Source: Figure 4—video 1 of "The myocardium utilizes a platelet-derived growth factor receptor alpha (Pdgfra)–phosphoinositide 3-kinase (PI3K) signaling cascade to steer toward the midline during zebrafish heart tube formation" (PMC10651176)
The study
In zebrafish embryos, two populations of myocardial cells, one on each side, move to the midline and merge (cardiac fusion). The authors block PI3K signalling with drugs or a dominant-negative construct, and test what it does in this movement.

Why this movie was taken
To view the membranes of single myocardial cells during cardiac fusion. Embryos were injected at the one-cell stage with myl7:lck-eGFP plasmid, which labels the plasma membrane of scattered myocardial cells (dark on a light background); the methods indicate that the host embryos also carry Tg(myl7:eGFP). Left panel: DMSO control, a set of posterior myocardial cells. Right panel: 20 µM LY294002, a PI3K inhibitor. Treatment ran from bud stage to the 20-somite stage. Medial (towards the midline) is to the right in both panels. Red arrowheads are added by the authors to mark membrane protrusions. 3D reconstructions of confocal stacks, about 90 s apart, for about 2 h; each panel has its own clock (h:min:s). Scale bar 10 µm.

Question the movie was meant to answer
Do myocardial cells extend membrane protrusions during cardiac fusion, in which directions, and does this differ when PI3K is inhibited?

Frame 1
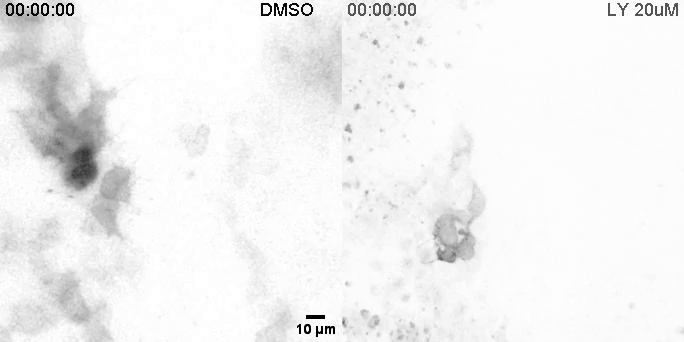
Myocardial cells on one side of each embryo are on their way to the midline, where they will meet the opposite population and begin building the heart tube. Other zebrafish work shows that these cells form a cohesive epithelium moving next to endoderm and fibronectin-rich matrix, and that PDGF signalling helps direct them medially (PMC5298878). PI3K could link such a cue to movement: it makes the membrane lipid PIP3, which in many migrating cells promotes Rac activity and actin-driven protrusion. The experiment asks whether these cells protrude, which way, and whether that depends on PI3K.

Because lck-eGFP anchors in the plasma membrane of scattered myl7-expressing cells, individual edges can be seen that would be lost in a uniformly labelled sheet. In the control, the cells already look active at their borders: one extends a tapered process ending in a fine filament toward the midline, and the pair just posterior-medial to the brightest patch bears short, filopodium-like spikes, several on its medial side. The LY294002-treated cells form a compact group of mostly rounded cells, with an elongated cell alongside. Their medial edges look smooth, but the lateral edge is finely frilled and the most strongly labelled cell sends a thin filament laterally. Labelling differs between the panels, and a single frame cannot show protrusion dynamics or migration speed.

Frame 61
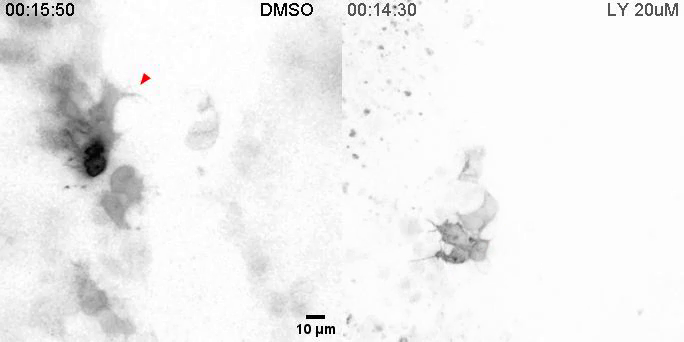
The control cells keep probing toward the midline, whereas the PI3K-inhibited cells protrude mostly away from it. In DMSO, the medially directed process shortens around 9 to 13 min, then sends out a thin filament again by 15:50 (arrowhead). The neighbouring pair also extends fine filaments from its medial side, so this edge is dynamic, probably through repeated cycles of actin assembly and retraction. The brightest patch resolves into two rounded outlines by about 09:30; it is probably two overlapping cells, though a division is not excluded.

With LY294002, the cells look angular from 02:54, partly because the imaged view changes in that step, and then grow longer spikes, mainly on their lateral side, with one marked medially at 08:42. Protrusion therefore does not strictly require full PI3K activity. Reduced PI3K may instead weaken the medial bias, perhaps by blunting PIP3 asymmetry, though some lateral spikes could be retraction fibres. Cells in both panels shift about 5 µm medially, but surrounding structures drift by nearly as much, so this interval does not give a fair comparison of migration speed.

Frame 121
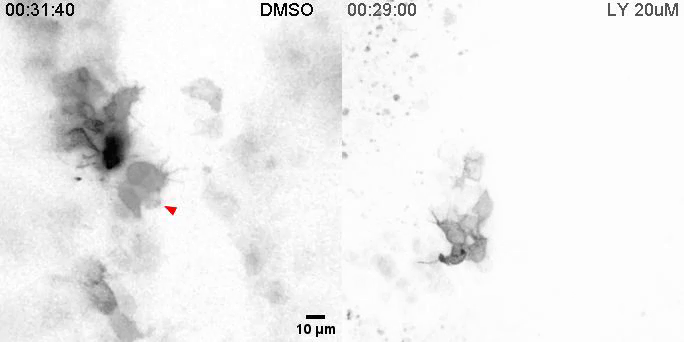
The control cells intensify their probing as they advance on the midline, while the PI3K-inhibited cells keep remodelling but stay biased laterally. In DMSO, the tapered process splits into several fine filaments by about 20 to 25 min, then shortens to a blunt, spiky end. The neighbouring pair joins in from about 19 min, while that process is still active: its medial spikes lengthen, its front draws out, and a fan of filaments peaks near 28:30 before thinning, with a broader bulge marked at 31:40. Neighbours therefore protrude in overlapping bouts with a shared medial bias, as expected if they read a common cue. The pair moves about 9 µm medially while faint tissue on the opposite side does not move with it, so this is real approach and not drift of the view; the gap ahead of the pair is now about 20 µm. Thin lateral strands behind the brightest patch are probably retraction fibres.

With LY294002, the cells reshape and gaps open between some of them, yet the cluster barely advances. Its long lateral spike persists while the cell body stays nearly in place, so a retraction fibre formed by current forward movement is less likely. Actin remodelling evidently continues, but is poorly converted into directed movement.

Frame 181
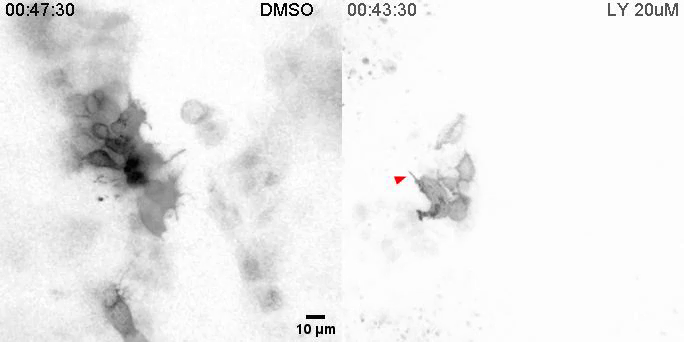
The control cells keep renewing protrusions on their medial side. The pair's filaments withdraw into a blunt front by about 35 min, its posterior-medial corner draws out by about 39 min, and new medial spikes appear by 47:30. From 36:25, a finger beside the brightest patch also bends, shortens and lengthens again toward the midline. Repeated regrowth in the same direction suggests a stable bias steering short-lived actin structures. A more posterior control cell is an exception, with a tuft of filaments directed anteriorly and anterior-medially from about 44 min. The group advances about 8 µm medially. The speck behind it keeps pace but opposite-side tissue does not, so this whole side of the embryo is approaching the other, by active migration, tissue movement or both.

The PI3K-inhibited cells also cycle: the long lateral spike shortens by 36:15, regrows posterior-laterally, then is a stub again by 42 min, while a new one grows from the anterior-lateral corner by 43:30. Their spikes are therefore dynamic but mostly lateral or posterior, supporting altered direction rather than lost protrusion. The abrupt anterior-lateral shift at 30:27 is a reframing of the view, not migration; after it, the cluster creeps a few micrometres anteriorly with no medial gain.

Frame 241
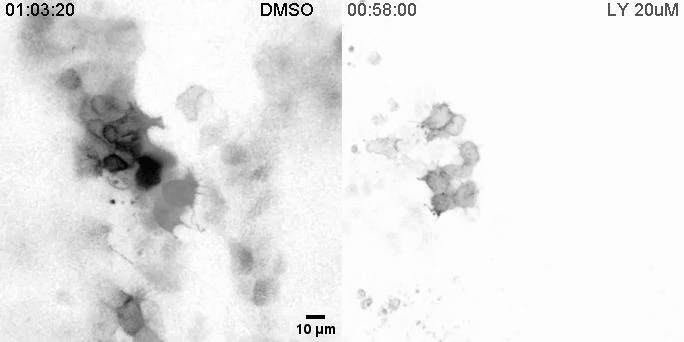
The control cells close the last of the gap in front of them while passing protrusive activity between neighbours. The finger beside the brightest patch kinks at its tip around 52 min and withdraws by about 55 min, reappears only briefly, then gives way to a blunt edge. As it withdraws, a more anterior cell draws out a long tapered process toward the midline, which shortens to a forked end. The pair regrows several medial filaments by 01:03:20, one long and curled, and a lateral cell extends a long filament posterior-medially. A slender, probably searching filament may thus lose its anchorage and collapse while the direction persists. The pair gains about 8 µm, and its medial filaments now reach faint tissue of the opposite side, probably the other myocardial population. The bright patch's two lobes become one mass, but the view changes at 58:35 and the signal is near saturation, so this does not show whether cells divided.

With LY294002, filaments sprout posteriorly and laterally, branch by about 48 to 52 min, then shorten, so dynamic actin remains misdirected. At 58:00 extra cells appear and the cluster looks rounder in a single step, probably because the imaged volume was reset, so neither change is evidence of migration or retraction.

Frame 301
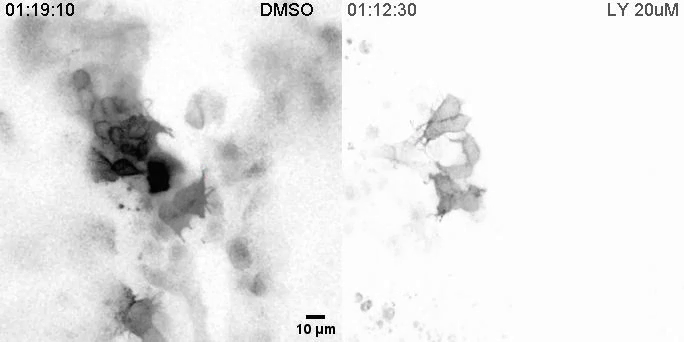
The control cells start another round of medial protrusion as they meet the opposite side, and the PI3K-inhibited cells change shape without forming a shared medial front. In DMSO, the pair's long curled filament is gone by about 01:08, leaving short medial spikes. An anterior-medial corner then draws out by 01:16, and by 01:19:10 the pair is angular, with a tapered point and several spikes. The anterior cell's forked process persists throughout, so broader projections may be better anchored than hair-like filaments. The group shifts about 5 µm medially. The nearby specks move with it, but the opposite tissue moves slightly the other way, so the two sides are converging and drift of the view cannot explain it.

With LY294002, the rounded cells flatten and become angular. The anterior pair elongates obliquely and fans out filaments from its posterior-lateral corner, as a neighbour becomes crescent-shaped beside a gap. Membrane label concentrates at the posterior tip of one cell until about 01:10, then spreads into short posterior spikes. The medial-most cell starts a small protrusion near 01:02 that has grown into a medial process by 01:12:30, so medial protrusion is not abolished. This favours weakened directional bias over lost actin activity; tension across the cluster may also shape these cells.

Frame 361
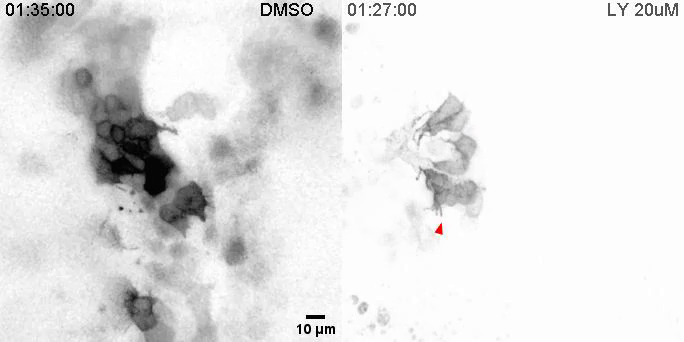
The control pair completes a full extend-and-withdraw cycle and stops advancing, while the PI3K-inhibited cells go on protruding in several directions. In DMSO, the pair's anterior-medial corner extends a long filament with a hooked tip by 01:23:55. The filament shortens within about 3 min, and by 01:35:00 the pair is compact, with short medial spikes and a posterior-medial corner marked at 01:33:25. Its membrane signal strengthens as part of a rise seen in other labelled cells too, so accumulating reporter is a likely cause, with membrane folding adding texture. The anterior cell keeps its medial process, now thinner and slightly longer. The pair gains almost no ground, probably because it has reached the opposite side's tissue, so protrusion here may serve contact more than travel.

With LY294002, the anterior pair keeps its lateral filaments and shows a faint medial protrusion around 01:19:45. The medial-most cell holds a slender medial process from 01:12 to about 01:24, yet the cluster stays nearly in place around its persistent gap. A posterior cell's spikes lengthen posteriorly by 01:27:00. Orientation is therefore mixed, and one cell protruding medially is not enough to move the group; altered adhesion could also limit traction.

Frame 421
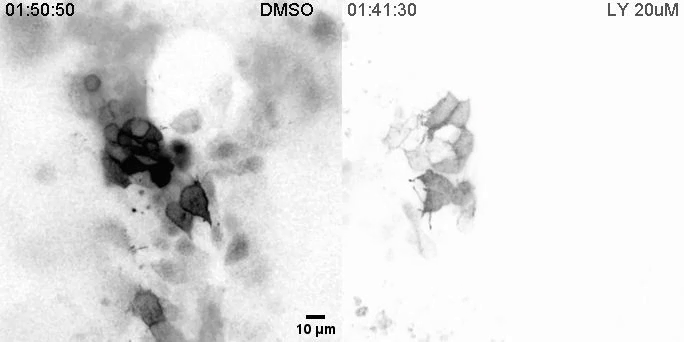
The control pair switches from many short medial spikes to one anchored-looking front. From about 01:37 its medial cell's posterior-medial corner draws out, sharpens into a tapered process by 01:43 and persists to 01:50:50 as the cell becomes teardrop-shaped. This outlasts the earlier hooked filament, so actin and adhesion are probably consolidating there. The anterior cell's long-lived medial process thins to a faint remnant after 01:44:30, and a separate filament from the same corner points anteriorly from about 01:41 to 01:49. A pale rounded outline appears at that edge from 01:46, perhaps a cell rounding before division. A dark rounded body emerges from beside the brightest patch from 01:43 and looks separate by the end; a bleb, a daughter cell or a deeper cell are all possible. The posterior cell sends a long filament anteriorly from about 01:38 to 01:43, another departure from the medial bias.

With LY294002, the posterior cell spreads and its posterior spikes splay, then give way to one posterior filament and lateral spikes. A medial protrusion is marked at 01:31:21. The anterior pair's lateral filaments shorten and the gap narrows, without clear medial advance, again suggesting poorly oriented activity.

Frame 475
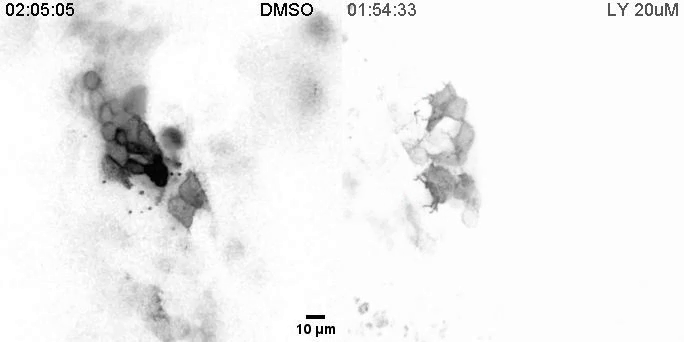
The control pair gives up its single front and returns to short medial spikes, while the PI3K-inhibited cells still protrude mainly laterally. In DMSO, the tapered posterior-medial process blunts gradually from about 01:57, so the consolidation I suggested was temporary. The two cells become polygonal along a straighter shared border, probably reflecting junctional tension within the epithelium. The pale rounded outline anterior to them is gone by 01:52:25, and the cluster's medial edge becomes straighter and finely spiked; whether that cell divided or flattened is unclear. The dark rounded body stays separate and medial to the cluster, and small specks appear beside the brightest patch from 01:57. The posterior cell again sends short filaments anteriorly. The final dimming affects the whole panel, so it does not show reporter loss.

With LY294002, the anterior pair fans filaments anterior-laterally (marked at 01:47:18), and the posterior cell's long filament gives way to lateral and branched posterior spikes. The cluster gains no clear medial ground. Overall, these cells favour PI3K biasing protrusion direction rather than enabling protrusion, although two embryos cannot establish how consistent this is, or that misdirection causes the poor advance.

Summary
Before the heart tube forms, myocardial cells travel toward the midline as a cohesive sheet while individual cells probe with protrusions that are probably actin-based. In DMSO, these probes are short-lived but their medial direction mostly lasts. The pair beside the brightest patch fans out filaments near 28:30, regrows them by 01:03, withdraws a long hooked filament after 01:24, holds a tapered front from about 01:43 to 01:51, then returns to short spikes. Neighbours' bouts overlap but differ in timing. The pair moves about 35 µm medially by 01:19 (0.4 µm/min), then nearly stops. Faint tissue opposite moves slightly the other way, so the gap truly closes, and the pair stops about when it reaches that tissue. Other cells on its side move with it, so active migration and tissue movement cannot be separated.

With LY294002, cells cycle through extension and withdrawal throughout, mostly laterally or posteriorly (29:00, 01:27, 01:54). Their cluster reshapes around gaps and gains only a few micrometres medially, nearly all in the first 20 min. An abrupt anterior shift at 30:27 is reframing, and a probable volume reset by 58:00 reveals extra cells. PI3K probably helps link a medial cue to where protrusions form.

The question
Yes, myocardial cells protrude in both conditions. Control protrusions are mainly medial (28:30, 01:03:20, 01:23:55, 01:43 to 01:50), with exceptions, notably a posterior cell with anterior filaments from about 44 min on. PI3K-inhibited protrusions are mainly lateral or posterior (29:00, 01:27:00, 01:54:33); only about a tenth point medially, though one cell holds a medial process from 01:12 to about 01:24.

The movie answers clearly that protrusions exist, and partly that inhibition changes their direction. It shows few cells from one embryo per condition, labelling differs, and bright neighbours hide the lateral edges of the control pair. It cannot establish frequencies, nor whether misdirection causes poor advance. LY294002 also has other targets, so the dominant-negative PI3K is an important check.

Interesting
1. The inhibited cells' protrusions look laterally biased rather than random. A competing cue, free cluster edges or retraction fibres could explain this. Moderate confidence in the pattern, low in the cause. Test: map protrusion angles against cell contacts, and image PIP3 and F-actin reporters in mosaic dominant-negative cells.

2. The control pair's advance stops as the gap ahead closes, yet protrusion continues. Contact with the opposite population may halt travel while protrusions serve adhesion. Fairly confident of the timing; contact itself is uncertain because the two tissues could lie at different depths. Test: label both sides in different colours, image N-cadherin at first contact, and ablate one side to see whether the other overshoots. Published mean medial speed in wild type is 0.19 µm/min, and near zero in pdgfra mutants (PMC5298878), so the poor advance here resembles loss of PDGF signalling.

3. Specks behind the control cluster increase from about two at the start to several by 01:35 and 02:05, and others appear on its medial side from 01:57. They could be membrane shed from retraction fibres, or debris from dying cells. They travel with the cells, so they are a poor drift reference. Low confidence. Test: image at higher resolution with a death marker, and track independent landmarks such as endoderm nuclei.

